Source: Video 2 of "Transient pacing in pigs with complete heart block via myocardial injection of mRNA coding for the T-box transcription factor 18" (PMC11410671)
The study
The authors deliver synthetic mRNA encoding the embryonic transcription factor TBX18 to heart muscle cells, in culture and in rats and pigs, and test what it does to their electrical behaviour.

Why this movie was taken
It is the control for optical mapping of electrical propagation. Neonatal rat ventricular myocyte monolayers were transfected with firefly luciferase (fLuc) mRNA, loaded with the voltage-sensitive dye FluoVolt, and mapped 2–3 days later during electrical pacing. Three rows show pacing at 1, 2 and 3 Hz. Left in each row: a round field showing the monolayer in a black-red-orange-white colour scale; no colour key is given, but brighter presumably means stronger dye signal (more depolarised). Right: a panel where a trace is drawn over a time axis in seconds (about 0–3 s; the 3 Hz axis starts near 0.4 s). The trace is unlabelled, presumably the optical voltage signal. The rows may not be in step, and the clip may loop. No scale bar; frame interval not given.

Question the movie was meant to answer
How does the voltage signal change across a control monolayer in space and time at each pacing rate?

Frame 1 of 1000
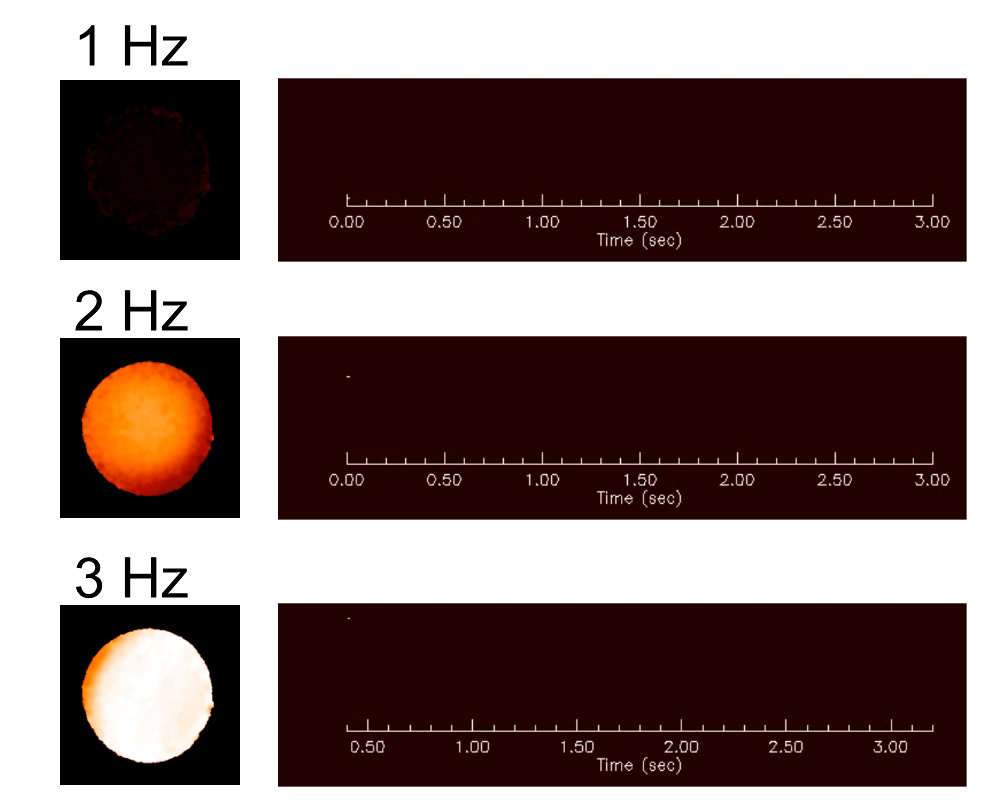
The monolayer is a sheet of neonatal rat ventricular myocytes coupled through gap junctions, mainly connexin 43. In such sheets, a paced site fires through fast sodium channels, current passes through the junctions to depolarise neighbouring cells, and a wave spreads; L-type calcium current sustains the depolarisation and potassium currents end it. FluoVolt in the membrane brightens with depolarisation, so it reports this cycle. Luciferase mRNA controls for transfection and foreign translation without TBX18, a factor known from other work to push myocytes toward a pacemaker-like state and lower connexin 43. Pacing at 1, 2 and 3 Hz asks whether ordinary myocytes capture each beat, conduct it evenly and recover in time as the rest interval shortens.

The three recordings begin at different phases of the cycle. At 1 Hz the sheet is at rest, with almost no dye signal and the trace at its floor. At 2 Hz the cells are partly depolarised, less so along one margin. At 3 Hz nearly all cells are strongly depolarised, with one edge weaker. These graded margins suggest that cells there are at a different phase from the rest, but one frame cannot tell a late-activating edge from one already repolarising, nor give the wave's direction.

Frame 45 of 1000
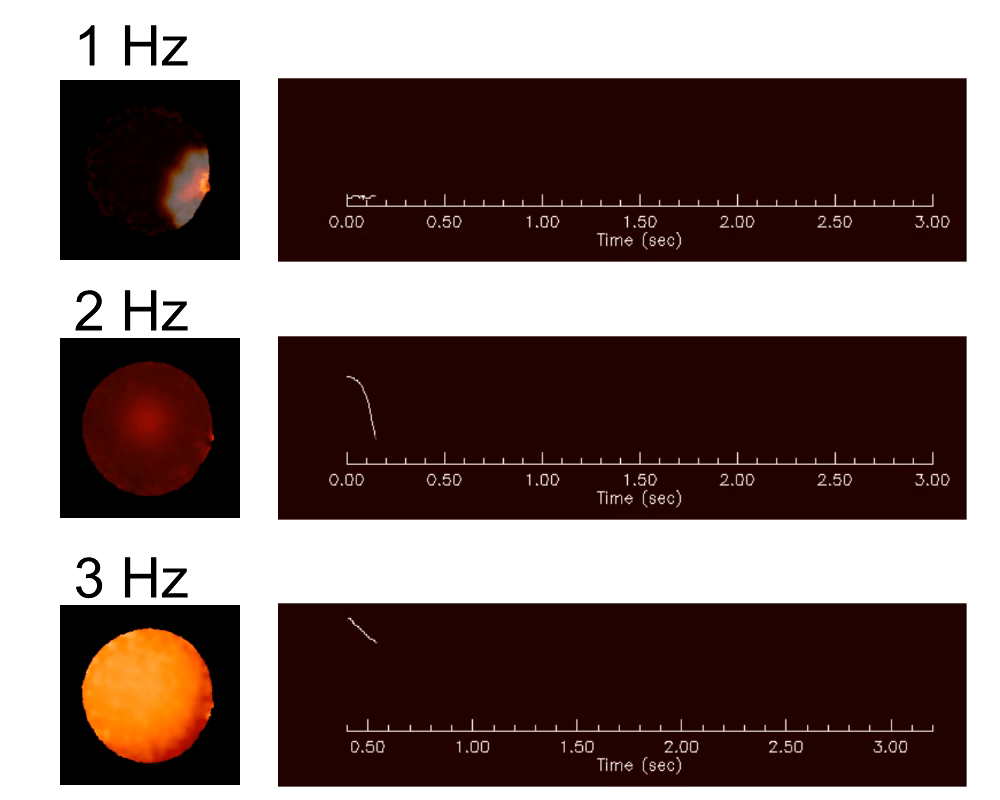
At 1 Hz the sheet fires its first beat in this clip: after about 0.13 s at rest, myocytes at one margin depolarise and the front spreads inward. It grows from a barely visible patch to about a seventh of the sheet in roughly 6 ms. That speed fits regenerative sodium-channel firing passed on through gap junctions. The trace is still flat, so its recording site probably lies ahead of the front.

The other sheets settle the earlier ambiguity. At 3 Hz the weak edge, opposite the side that fires first at 1 Hz, soon fills in, so it was activating late. The whole sheet then slowly repolarises, led by the earlier-activated side. At 2 Hz the dim margin was already repolarising: recovery closes in from the rim and the centre recovers last, as the trace falls slowly, then steeply, consistent with calcium current waning while potassium currents take over. This inward pattern is not a simple echo of one-sided activation, so central cells probably have longer action potentials, perhaps from regional differences in density or coupling.

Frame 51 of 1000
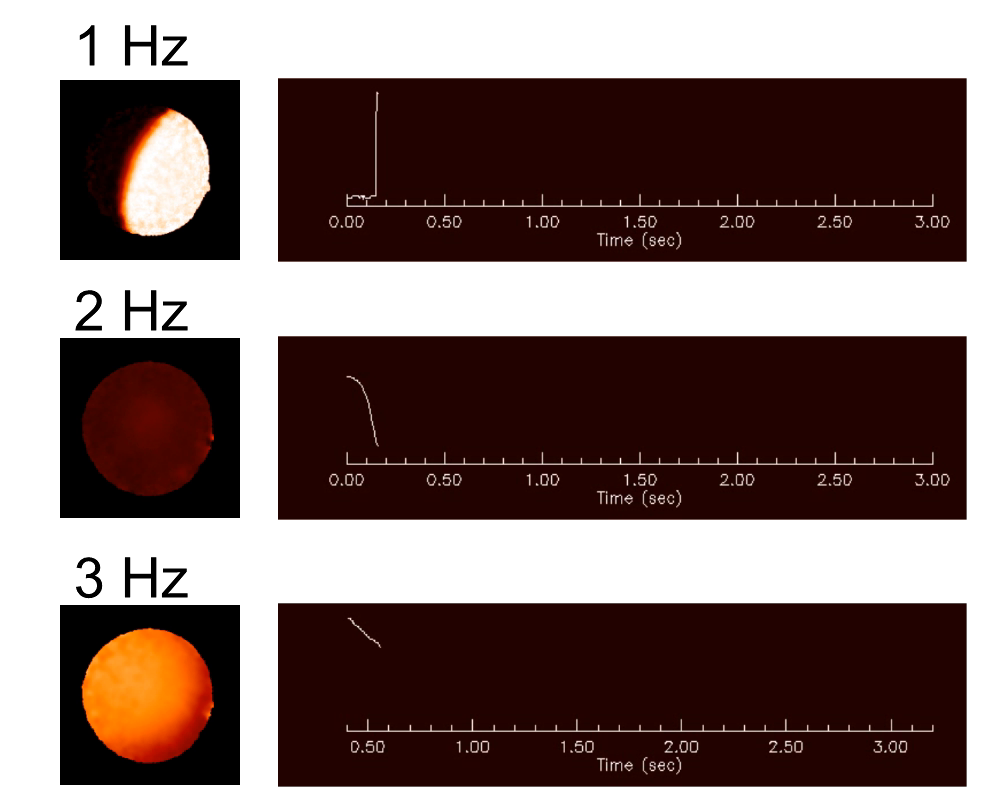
At 1 Hz the action potential sweeps through more than half the sheet, each firing patch bringing the next resting cells to threshold. In roughly 10–20 ms the front moves from near its starting margin to past the centre, smooth and unbroken, so the cells ahead are excitable and well coupled, with no sign of block. The trace jumps almost vertically from floor to peak as the front nears the centre, supporting a recording site there. Such an abrupt rise suits sodium-channel firing. Cells behind the front stay uniformly depolarised, as expected if calcium current is holding the plateau, though the saturated display may hide small differences.

At 2 Hz the last central cells are nearly repolarised and the trace approaches its floor, so the sheet is probably regaining sodium-channel availability before its next stimulus. At 3 Hz repolarisation deepens along the early-activated margin and spreads inward while the far side stays depolarised, so here recovery roughly follows activation order.

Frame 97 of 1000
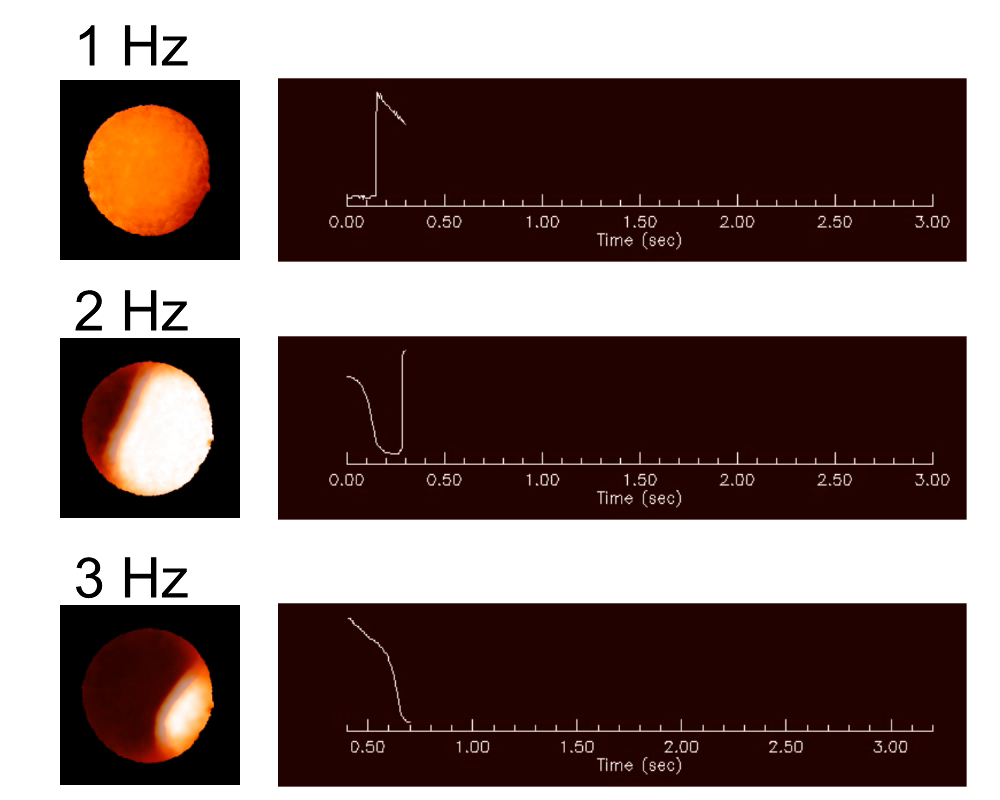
At the two faster rates the myocytes recover and fire again, while the 1 Hz sheet holds its plateau. At 2 Hz the whole sheet rests near the trace floor for roughly 0.1 s. A new wave then starts at the same margin that led at 1 Hz and passes the centre within about 25 ms, so enough sodium channels had recovered to support fast conduction.

At 3 Hz the rim recovers before an off-centre patch, correcting my earlier reading that recovery there mainly follows activation order. The inward pattern now appears at two rates, strengthening the case for longer central action potentials. The next wave begins at the shared margin, probably the paced site, only tens of milliseconds after the centre repolarises; whether it crosses the sheet is not yet shown.

At 1 Hz the wave has reached every cell. The signal declines slowly, slightly ahead at the early-activated margin, probably as calcium current inactivates and potassium current grows.

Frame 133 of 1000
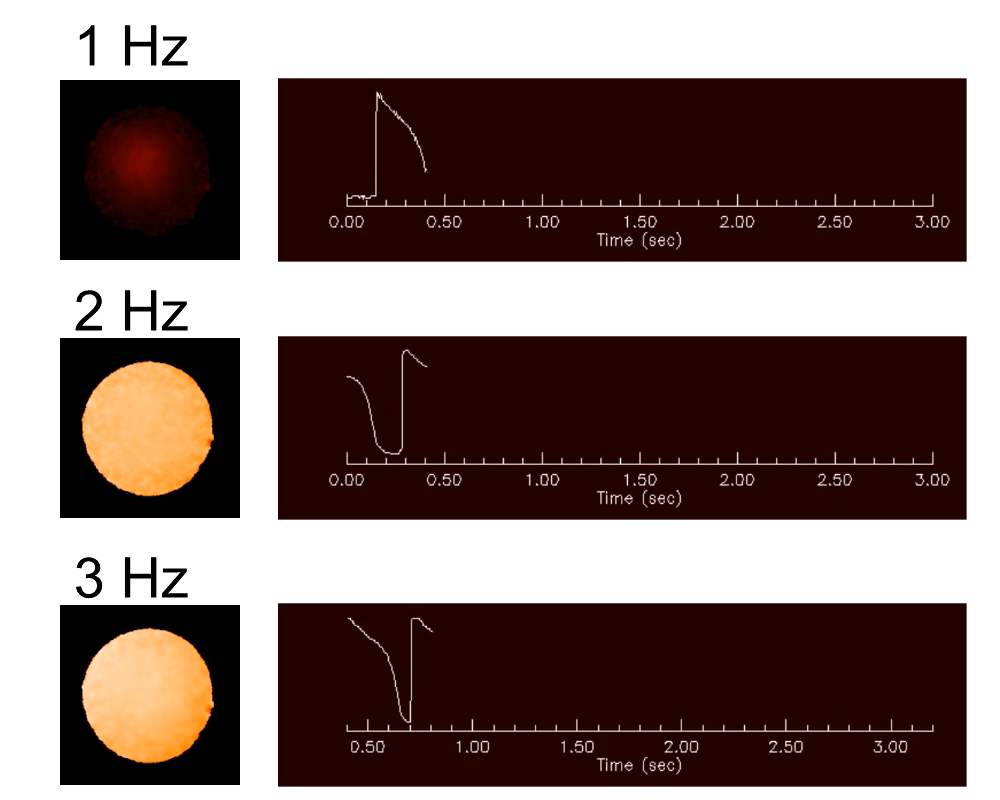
The 3 Hz wave crosses the whole sheet, answering the open question: even after only tens of milliseconds of rest at the centre, enough sodium channels had recovered for every region to fire. The front stays unbroken, with no visible block, but it is the slowest of the three: it takes about 49 ms to cross, against about 38 ms at 2 Hz and 33 ms at 1 Hz. Incomplete sodium-channel recovery after a short rest could slow it, although the rows may be different sheets. At 2 Hz the last far-side cells also fire. Both sheets then decline slowly and almost evenly, probably in a plateau supported by calcium current.

At 1 Hz the cells enter final repolarisation about 0.2 s after their upstroke. The paced margin leads, then recovery closes in from the rim and the centre stays depolarised longest, while the trace bends from a slow to a steep fall as potassium currents probably take over. The inward pattern now appears at all three rates, so it is probably a regional property of the sheet. The nearly uniform plateaus argue against simple edge dimming, although contraction could still distort the signal.

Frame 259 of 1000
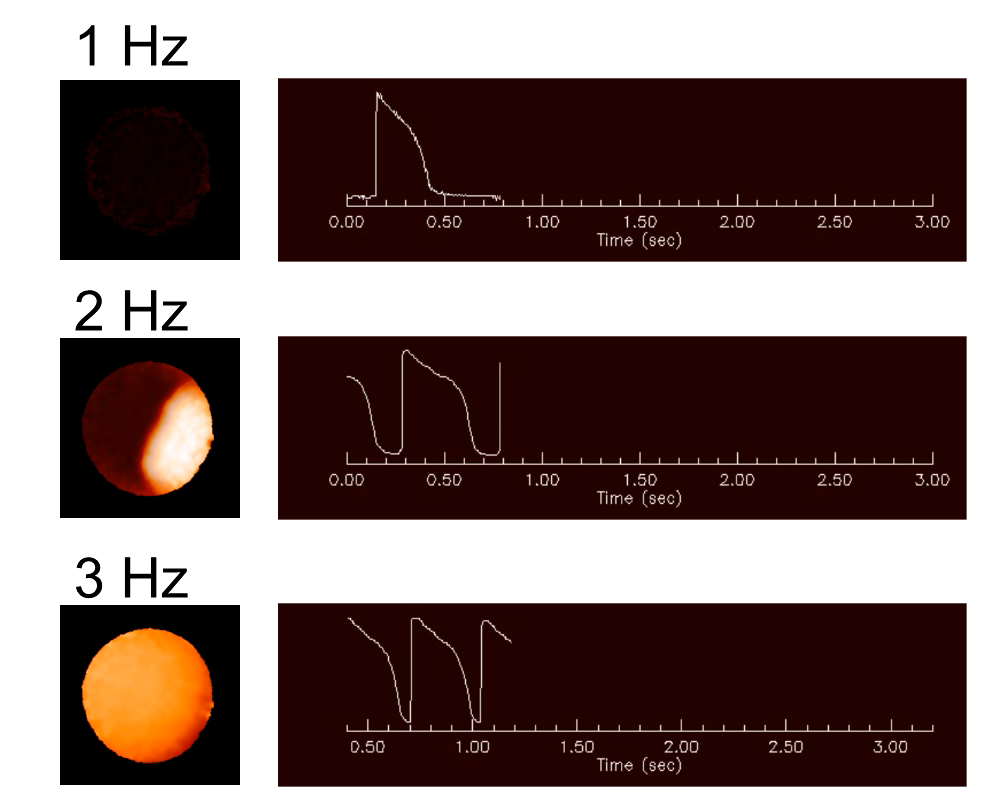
The myocytes follow the stimulus one-for-one at both faster rates: upstrokes are about 0.50 s apart at 2 Hz and 0.33 s apart at 3 Hz. At 3 Hz a further wave has crossed the sheet and the cells are in plateau, with the paced margin slightly ahead in its decline. At 2 Hz the next front is just reaching the centre from the same side, with a similarly smooth edge, so coupling and sodium-channel recovery remain sufficient.

Recovery again ended in the centre at both rates, so the inward pattern repeats from beat to beat. By the trace, the 3 Hz action potential lasts roughly 0.3 s against nearly 0.4 s at 2 Hz, probably rate-dependent shortening. The 1 Hz beat, also about 0.3 s, breaks that trend and may reflect a different sheet or recording condition.

At 1 Hz the cells have stayed quiet for over 0.3 s, with no upward drift or spontaneous beat, so this control shows no sign of pacemaker-like depolarisation here.

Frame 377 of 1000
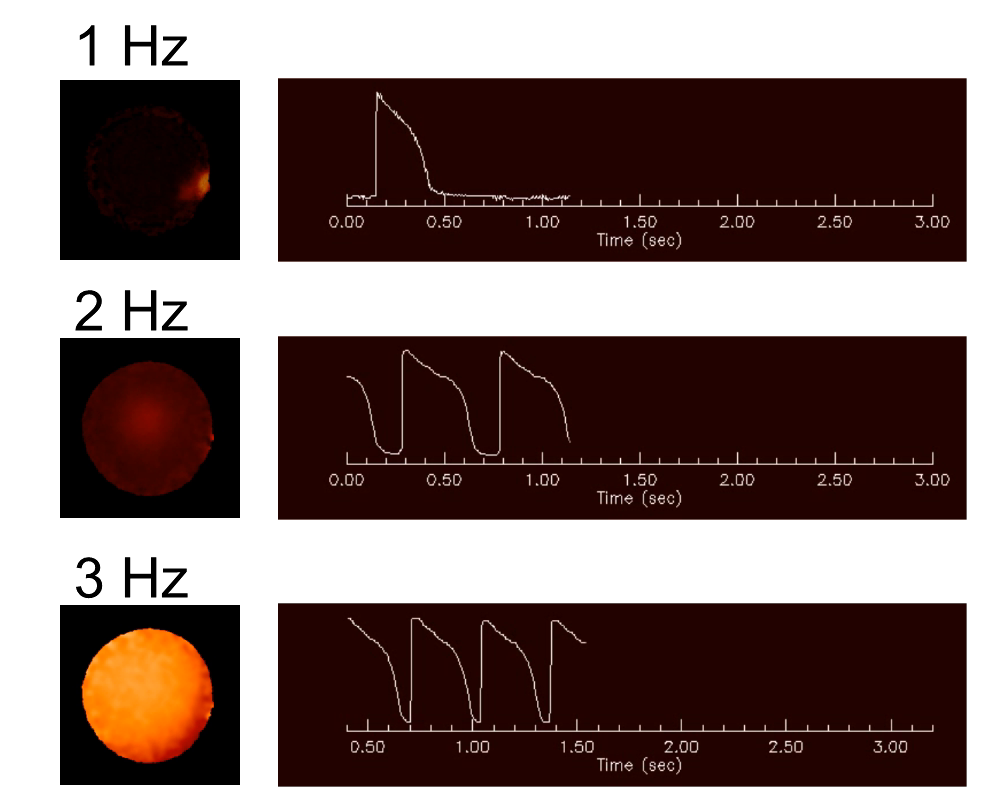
The 1 Hz sheet begins its second beat, about 1.0 s after the first. Its cells had stayed at rest for roughly 0.7 s, with no drift or extra beat, which extends the evidence against pacemaker-like activity in this control. Only a small patch at the same margin is partly depolarised while the trace stays flat, so this is the earliest stage of the wave. Such a confined origin fits point stimulation, where a few cells must supply enough current through gap junctions to bring their resting neighbours to threshold.

At 3 Hz the myocytes recover, conduct another complete wave from that margin and enter the plateau again. Upstrokes remain about 0.33 s apart, so enough sodium channels recover between beats. The second central action potential was 7-10 ms shorter than the first, out of about 275 ms. Two beats cannot tell alternation from a steady drift. At 2 Hz the wave likewise reached every cell, and repolarisation is now closing in on the last central cells, repeating the earlier pattern.

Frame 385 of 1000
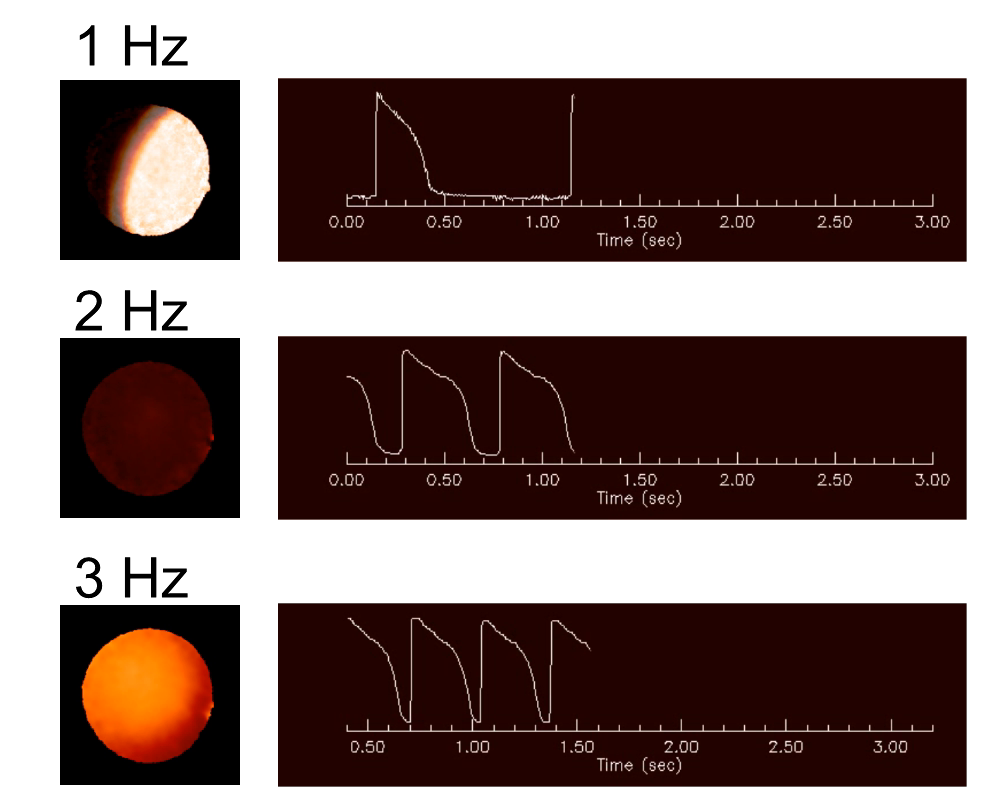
The 1 Hz myocytes turn the small starting patch into a full propagating wave. In about 25 ms the front crosses the centre and leaves only the far side at rest. It stays continuous with no stall, so the cells ahead are still well coupled through gap junctions and their sodium channels are available after the long rest. The front bulges forward from the paced margin, as expected when a small source feeds current outward. The trace shoots from floor to peak just as the front reaches the centre, again placing its recording site there. Its height matches the first beat, so the response looks reproducible.

At 2 Hz the last central cells finish repolarising and the sheet becomes nearly uniform at rest, completing another rim-to-centre recovery. At 3 Hz the plateau weakens, with the paced margin and adjoining rim leading and the trace just starting to steepen, probably as potassium currents begin to outweigh calcium current.

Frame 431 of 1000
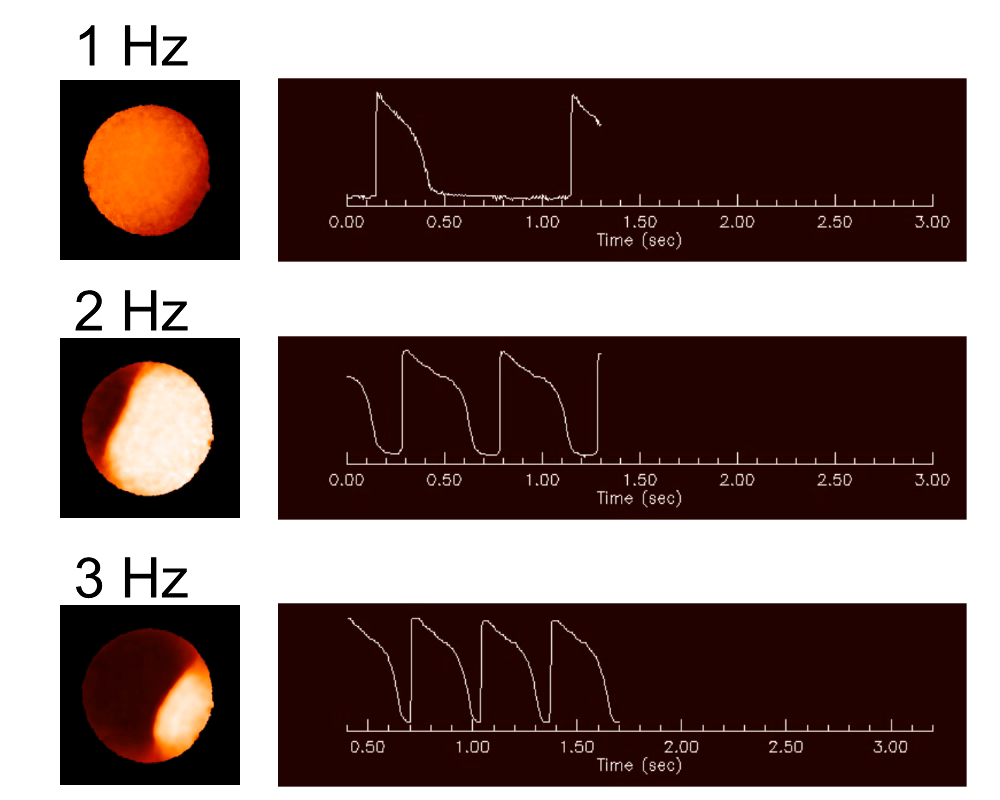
The 3 Hz myocytes finish recovering just in time for their next beat, the tightest part of the cycle in these recordings. Repolarisation closes from the rim onto the same off-centre patch over roughly 0.08 s, slower than the 50 ms a front takes to cross the sheet. That suits local differences in action potential duration better than activation delay alone. Cells at the paced margin are among the first to recover and have rested about 0.1 s when the next wave starts there; the late patch gets only about 0.06 s before the front arrives, making it the likeliest place for slowing or block at faster rates. Whether this wave crosses it is not yet shown.

The third 3 Hz action potential is as long as the first again, 6-8 ms longer than the second in the centre. Long-short-long is a first hint of alternans, but three beats are few.

At 2 Hz the sheet rests for about 0.1 s, then a smooth front from the same margin passes the centre within about 25 ms, keeping the 0.5 s beat interval.

At 1 Hz the second wave reached every cell. The plateau now declines much as in the first beat, with the paced margin slightly ahead, so activation and early recovery appear reproducible.

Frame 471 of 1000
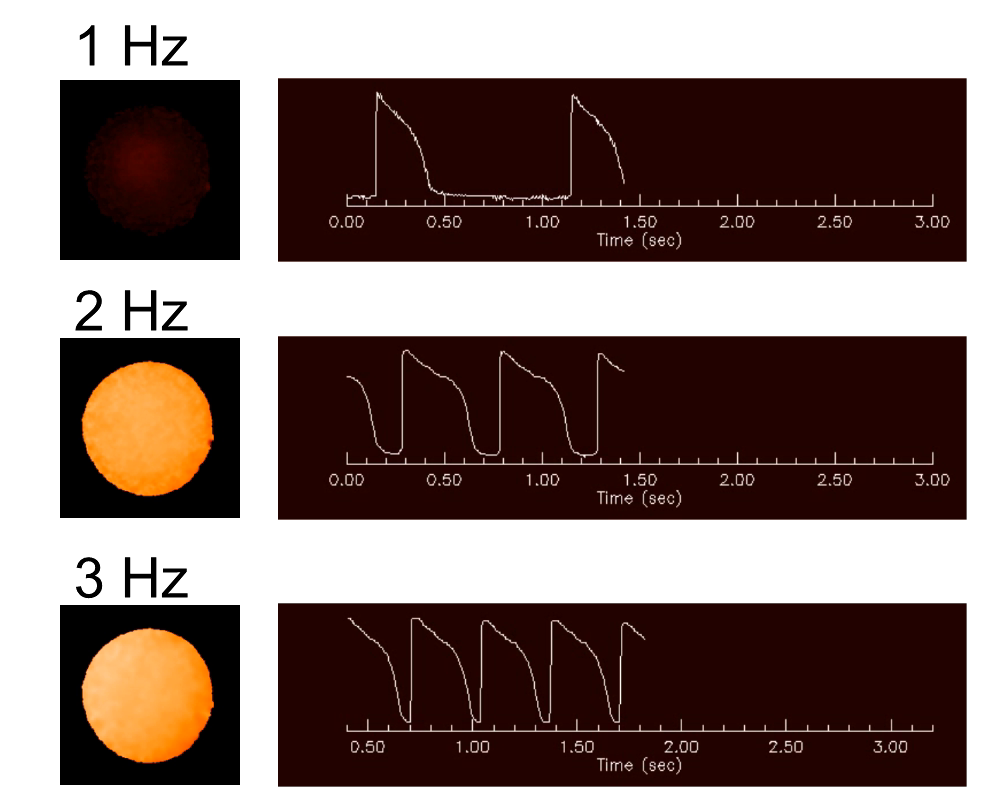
The late-recovering patch does not stop the 3 Hz wave, which answers the question left open. The front moves from the paced margin to past the centre in about 20 ms and almost reaches the far edge within roughly another 20 ms, much as in earlier beats. Its edge stays smooth, so even the cells with least rest probably have enough available sodium channels, and enough gap-junction coupling, to fire and pass the wave on. At 2 and 3 Hz the peak and the resting signal sink slightly together while the height of each beat hardly changes, so dye bleaching is likelier than fading excitability.

At 2 Hz the far side also fires, and the sheets at both faster rates then decline almost evenly in plateau, with the paced margin slightly ahead.

At 1 Hz the second beat repolarises as the first did: the paced margin leads, then the rim, with the centre last over about 0.1 s. This repeat supports a stable regional difference in action potential duration, although its cause remains unknown.

